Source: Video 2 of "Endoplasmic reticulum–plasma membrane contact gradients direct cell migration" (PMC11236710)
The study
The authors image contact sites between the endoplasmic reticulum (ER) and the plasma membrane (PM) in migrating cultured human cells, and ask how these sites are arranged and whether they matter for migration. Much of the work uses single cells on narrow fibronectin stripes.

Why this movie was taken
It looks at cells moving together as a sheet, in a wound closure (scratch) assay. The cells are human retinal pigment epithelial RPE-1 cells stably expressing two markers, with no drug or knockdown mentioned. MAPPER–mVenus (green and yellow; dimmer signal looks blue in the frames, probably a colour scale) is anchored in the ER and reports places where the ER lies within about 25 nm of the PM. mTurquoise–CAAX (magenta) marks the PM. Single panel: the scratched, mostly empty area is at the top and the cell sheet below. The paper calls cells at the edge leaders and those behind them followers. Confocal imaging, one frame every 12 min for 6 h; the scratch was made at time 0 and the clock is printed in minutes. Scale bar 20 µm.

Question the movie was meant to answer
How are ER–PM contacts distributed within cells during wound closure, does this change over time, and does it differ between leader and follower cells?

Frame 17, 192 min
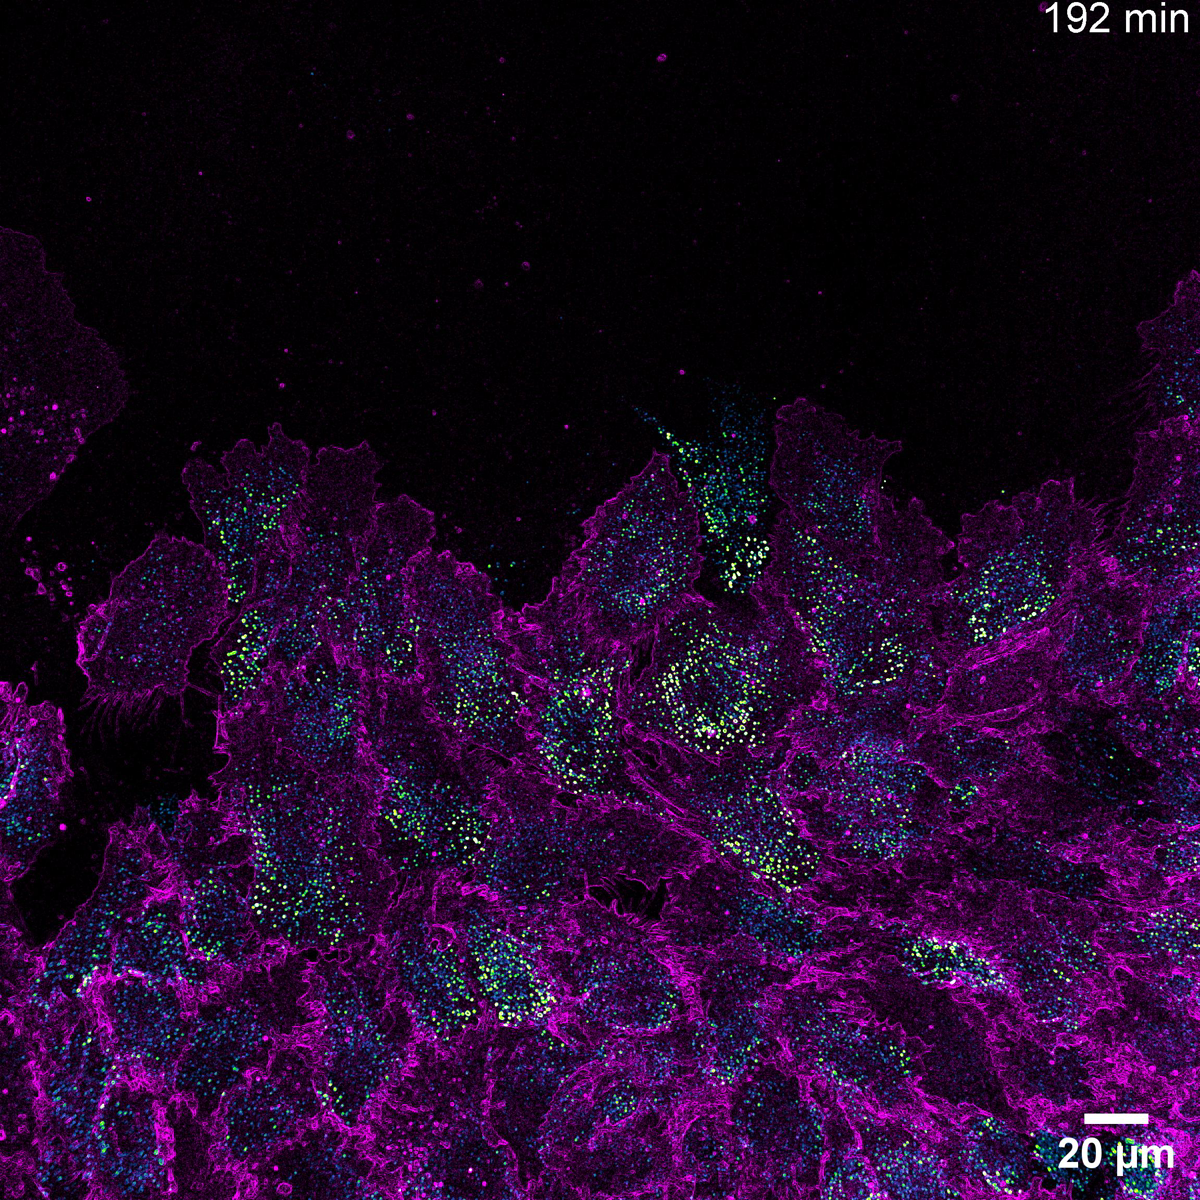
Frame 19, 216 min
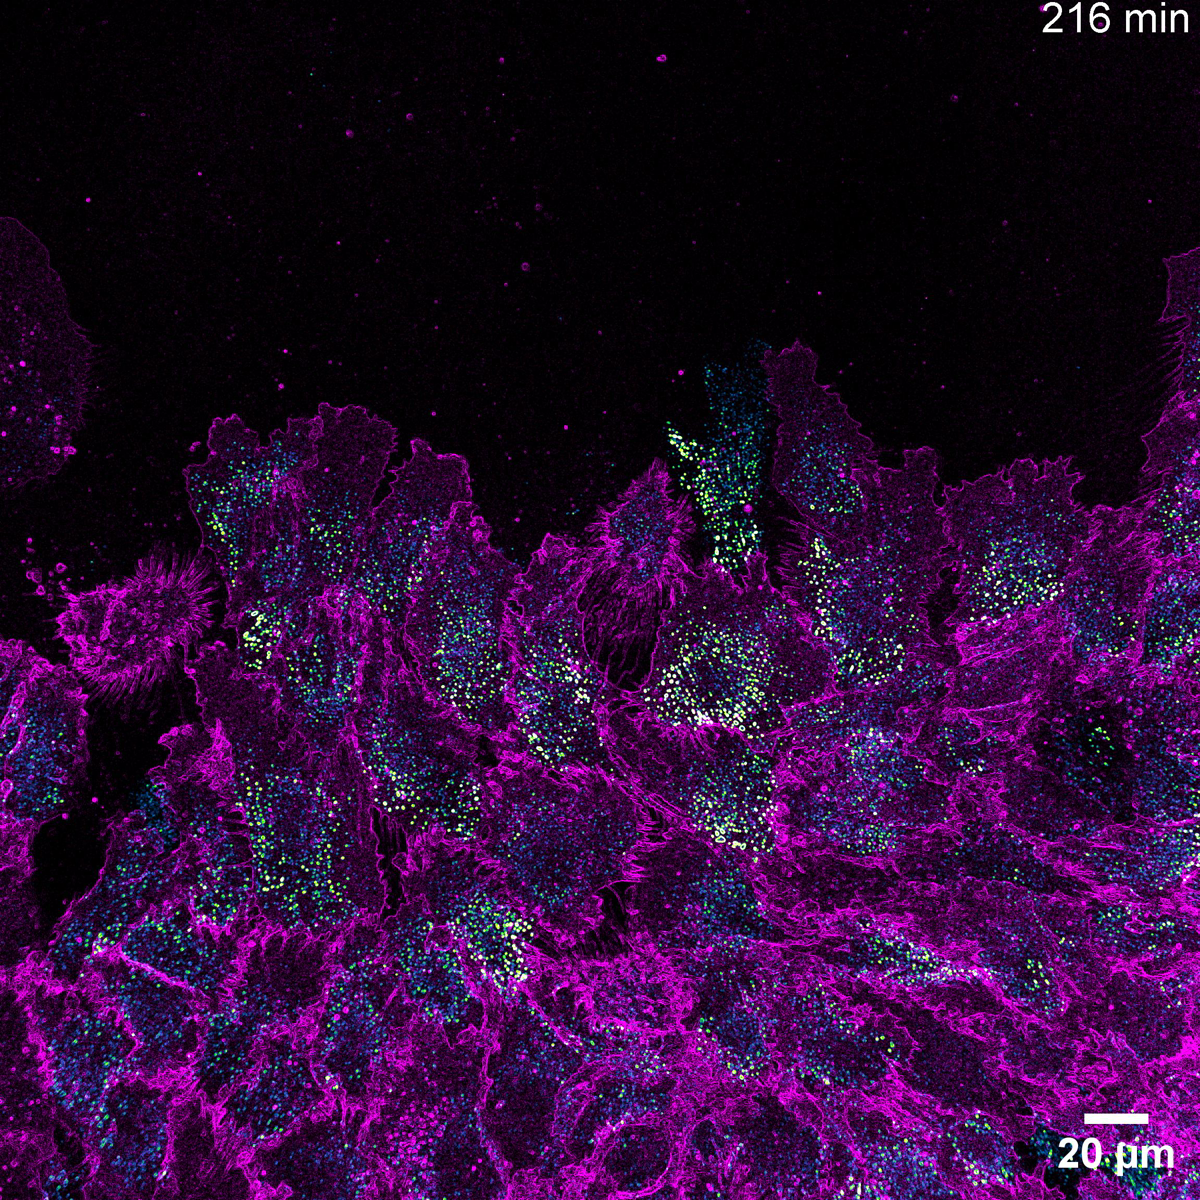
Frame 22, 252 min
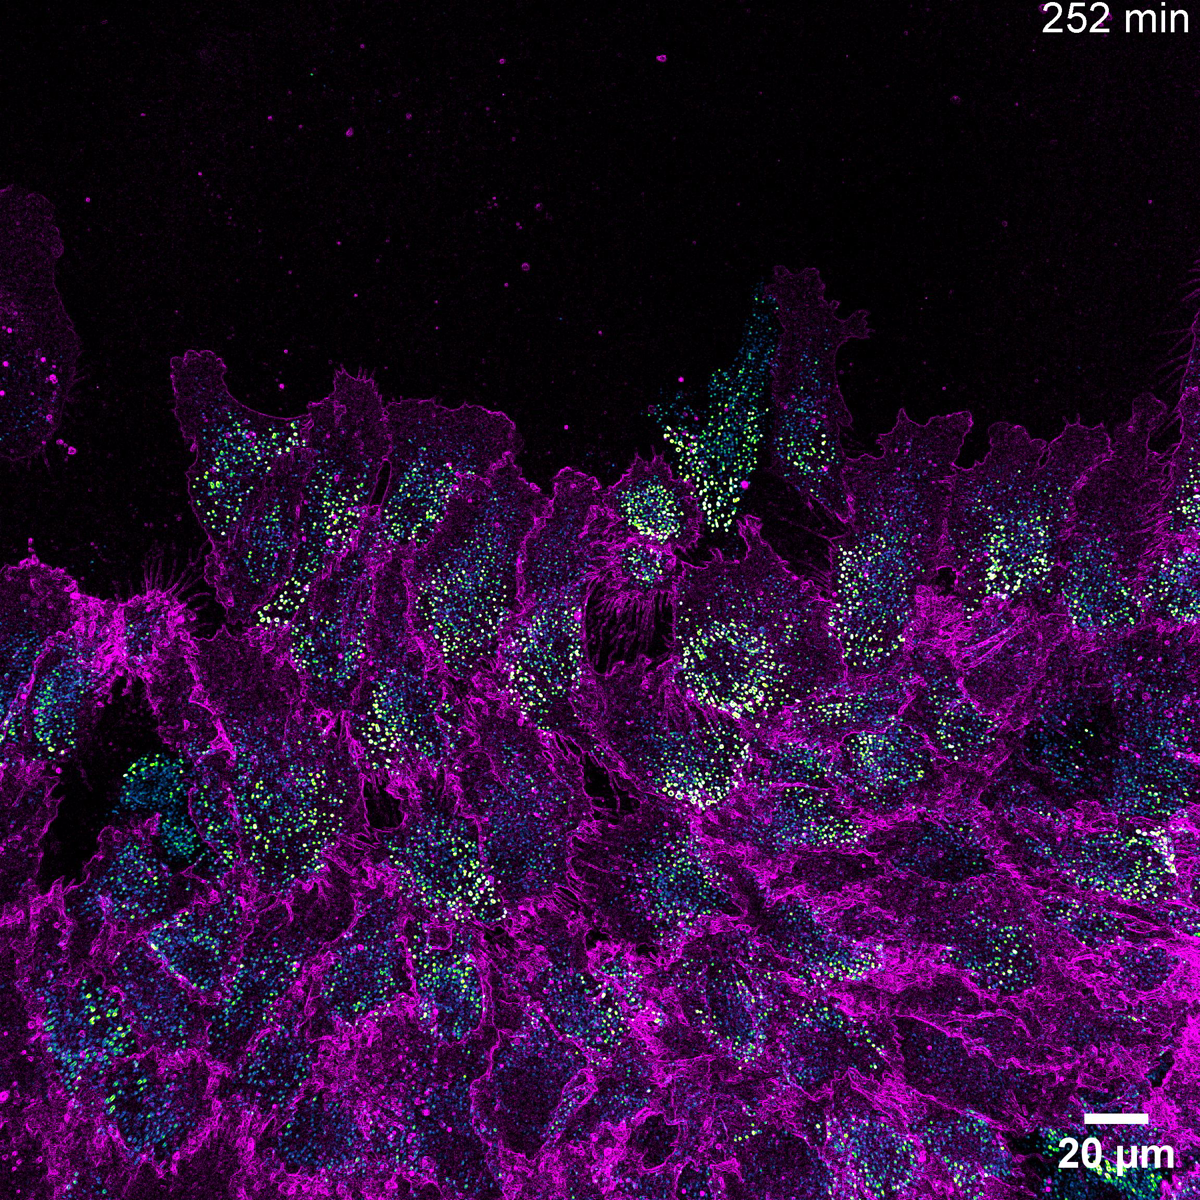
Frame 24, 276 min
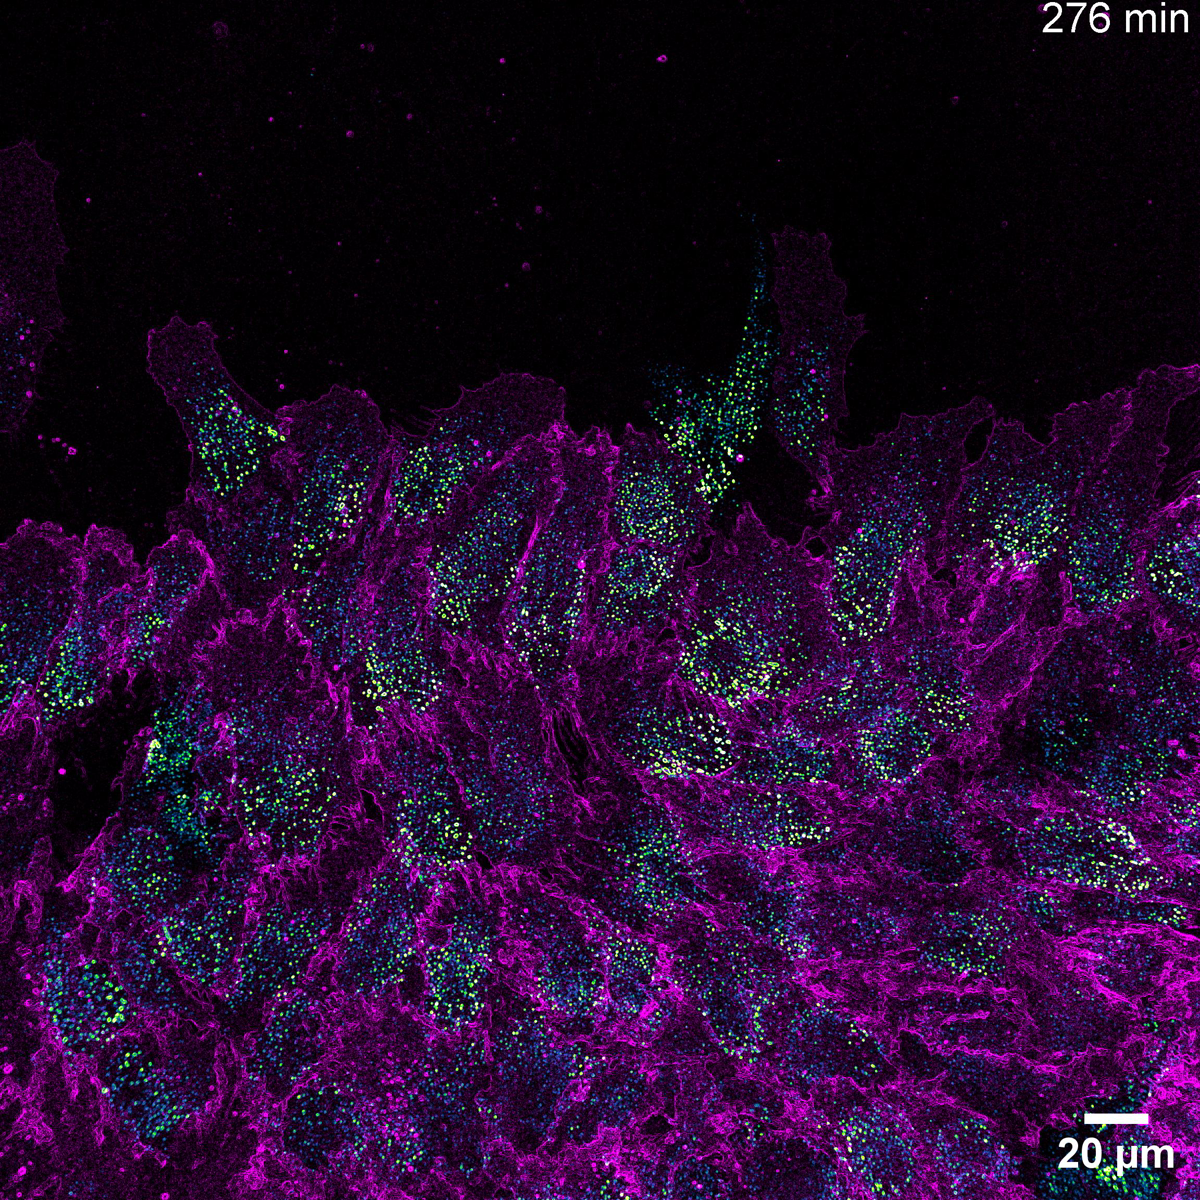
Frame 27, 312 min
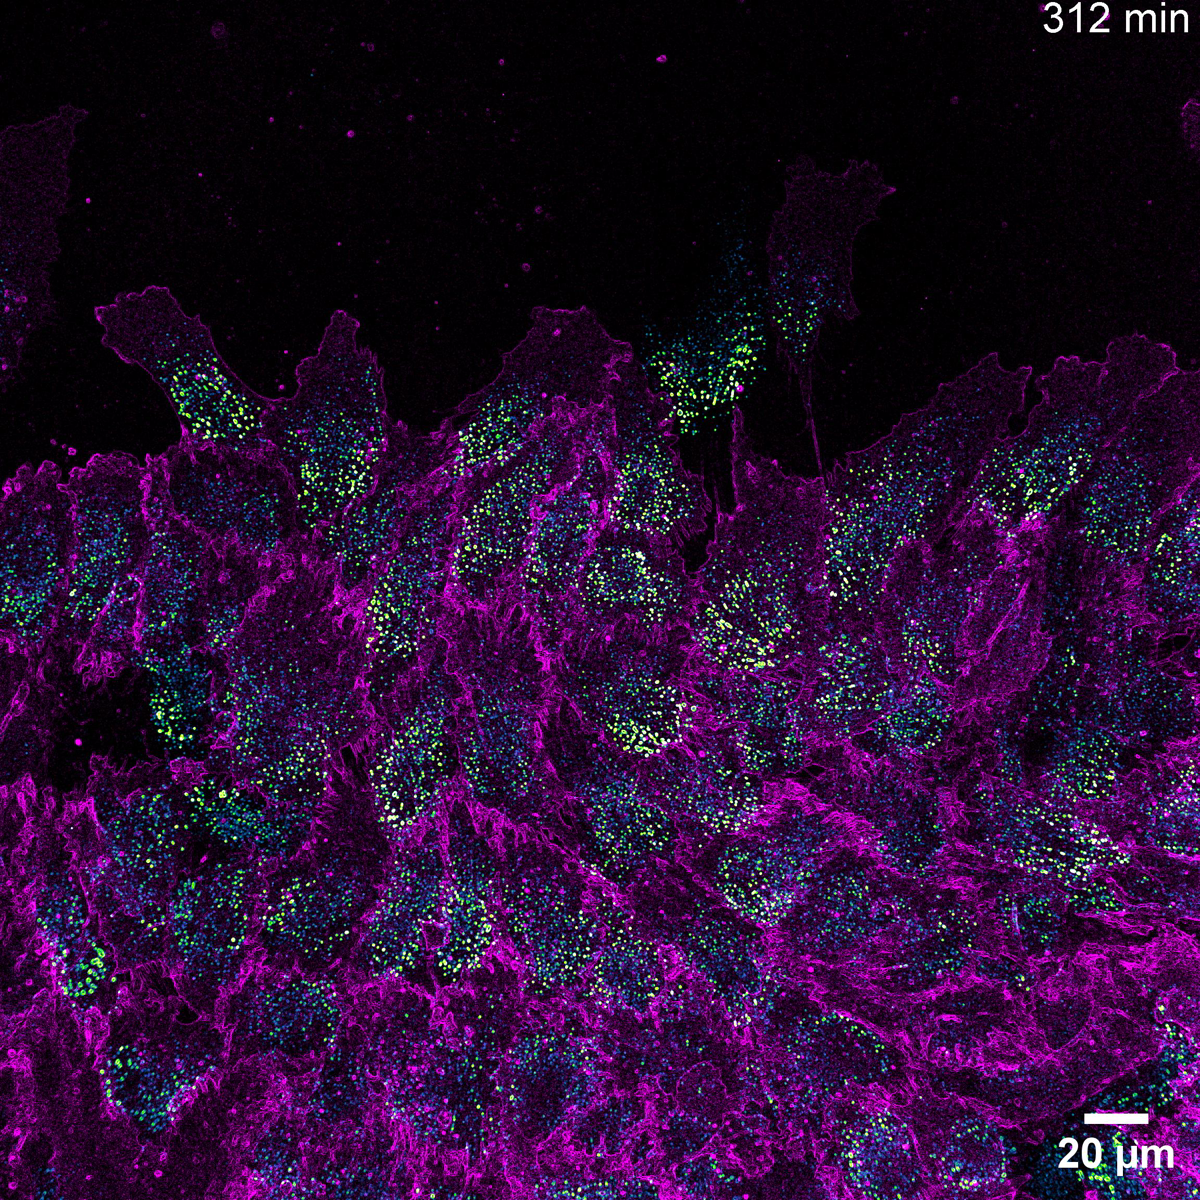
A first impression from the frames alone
Contacts come back stronger after a probable division than they were before it. Seen: before fading (0–144 min) this cell carries small, mostly dim MAPPER puncta. It nearly vanishes by 168–192 min, returns as two lobes by 216–240 min, and by 288–360 min both lobes carry larger, brighter puncta than the parent showed. The paired daughters of the early-rounding deep follower (frames 9–18), and those beside the CAAX-poor leader (frames 21–25), also look richer in puncta than their parents. Known: MAPPER contacts are fewer at metaphase in HCT116 cells, as cited in the notes. Inference: division may reset cortical ER and rebuild contacts past the earlier level, and successive divisions could feed the rise in contact density across the sheet. Smaller daughters, a change in focal height or more reporter per area could also explain it.

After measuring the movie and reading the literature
Daughter cells carry denser ER–membrane contacts than parents
In five of five dividing cells examined in one movie of a closing scratch, the signal marking where the endoplasmic reticulum touches the outer membrane dropped as the cell rounded up and came back denser in the daughters than in the parent; why it comes back denser is untested.

ER–PM contacts drop from view when these cells round up and come back denser in the daughters: 5 of 5 divisions examined, all in one movie. The tests that would give the cause (total reporter, ER marker, z-stack, chromatin marker) cannot be run on this file.

In the CAAX-negative cell, dim puncta fade from frame 14, are nearly gone at frame 18, and return at frames 19–21 as two lobes that move apart. Bright puncta go from at most 20 to 37 and finally 110; signal per area roughly doubles. The deep follower and the cell beside the CAAX-poor leader behave likewise, as do two further divisions.

This is more than the general brightening. Tracked patches with similar starting signal change by a median of 0.93–1.23 over the same windows; the five divisions step up 1.5–3.9-fold, above the 95th percentile each time, whatever the region size. Several results go the other way. Brightness per punctum clears that bar in only one of five. From its brightest pre-division frame, the first cell's step is barely above the null. One family's density partly relaxes within an hour. Cruder untracked tiles could not separate the steps from noise.

The first cell's daughters together carry what the parent carried, on half the area, and later growth falls on the parent's own earlier line. That favours a smaller footprint plus an ongoing rise. But in the other three families where both daughters could be measured, the combined total exceeded the parent's, so a true overshoot stays open. Totals do not settle it: of four hand-tracked non-dividing cells two gained, one was flat and one fell.

The larger inference, that divisions drive the sheet-wide rise, is not supported: the tracked families supply roughly a tenth of it at most, though divisions were not exhaustively counted.

The paper's figures of this experiment (Fig. 1i, Extended Data Fig. 2m,n) and its review file address gradients and tie the growing contacts to migration; the passages found do not mention division. The two other movies opened show no division. The nearest paper opened reports fewer MAPPER clusters at metaphase than in interphase, without following daughters. What remains new is only the denser return relative to the same parent, and a remembered paper on contacts in mitosis was not retrieved.

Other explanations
1. Division-triggered rebuilding past the parent level (about 25%). For: 5 of 5 step up per area by the first or second usable frame after separation; totals exceed the parent in 3 of 4. Against: A's total follows its own earlier trend; some non-dividers gain as much in total; baselines may already be lowered before rounding (B falls from median peak 21–25 to 15 by f9); C's density relaxes later.

2. Focus, cell height or basal adhesion as the main cause (about 17%). For: A leaves the plane as it rounds, and newly re-spreading cells may sit flatter; no z data. Against: A's daughters stay denser for about 2 h while spread and moving; in C, neighbours in the same plane do not change with it.

3. General sheet-wide rise only (about 5%). For: sheet green signal grows from 11.4 to 19.9; M and L gain. Against: matched tracked patches change by a median of only 0.93–1.23 in the same windows.

4. Display, bleaching or scaling artefact (under 2%). Top background is flat until late, when cells enter the area; stationary debris fades slightly; the step is local to dividing cells.

5. A's two lobes are not daughters (under 2%). They separate fully and go different ways, but there is no chromatin marker.

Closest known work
Nearest opened: PMC12244557 (LaBeRling, PLoS Biol 2025; passages read). In HCT116 cells MAPPER clusters per cell fall from 429 in interphase to 259 at metaphase. Same: fewer contacts in mitosis with a MAPPER reporter. Differs: stages compared between cells, no parent-to-daughter tracking and no overshoot in the passages read; LBR cluster density was similar in interphase and metaphase. Left as new: only the denser return in daughters, relative to the same parent.
Search-result openings only, not opened: PMC13337110 (ER rearrangement on mitotic entry through RTN4 phosphorylation), PMC8995094 (MAPPER tethers lengthen cortical ER), PMC10951641 (mitochondria–ER contacts expand in mitosis).
From memory, not retrieved: a 2019 PNAS paper on ER–PM contact remodelling and Ca2+ influx in mitosis. A lead only; it could remove the novelty.

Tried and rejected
'Divisions feed the rise in contact density across the sheet': not supported as a main cause. Families A, B, C and E gain about 0.93 M green units against 11.3 M for the whole image, about 8%; D could add at most about 0.23 M. Covered area also grew from 50% to 75%. Undetected divisions near the lower edge could raise this share; divisions were not exhaustively counted.
Untracked 90-px tiles were too noisy as a null (95th percentiles for mean signal 2.6–3.9); by that null A, C, D and E would not stand out. They compare different cells at the same place, so flow-tracked patches were used instead.
Tracking check: leader within about 30 px to f17; ring cell within about 25 px at f13 but about 37–53 px off by f21–29. So only 7–9-frame windows were used, and some null patches may have slipped off their cell, which would widen the null.
Punctum count per area is useless: it stays near 25 per 100 µm² because the detector saturates. D's left daughter was dropped because the ROI includes a neighbour.

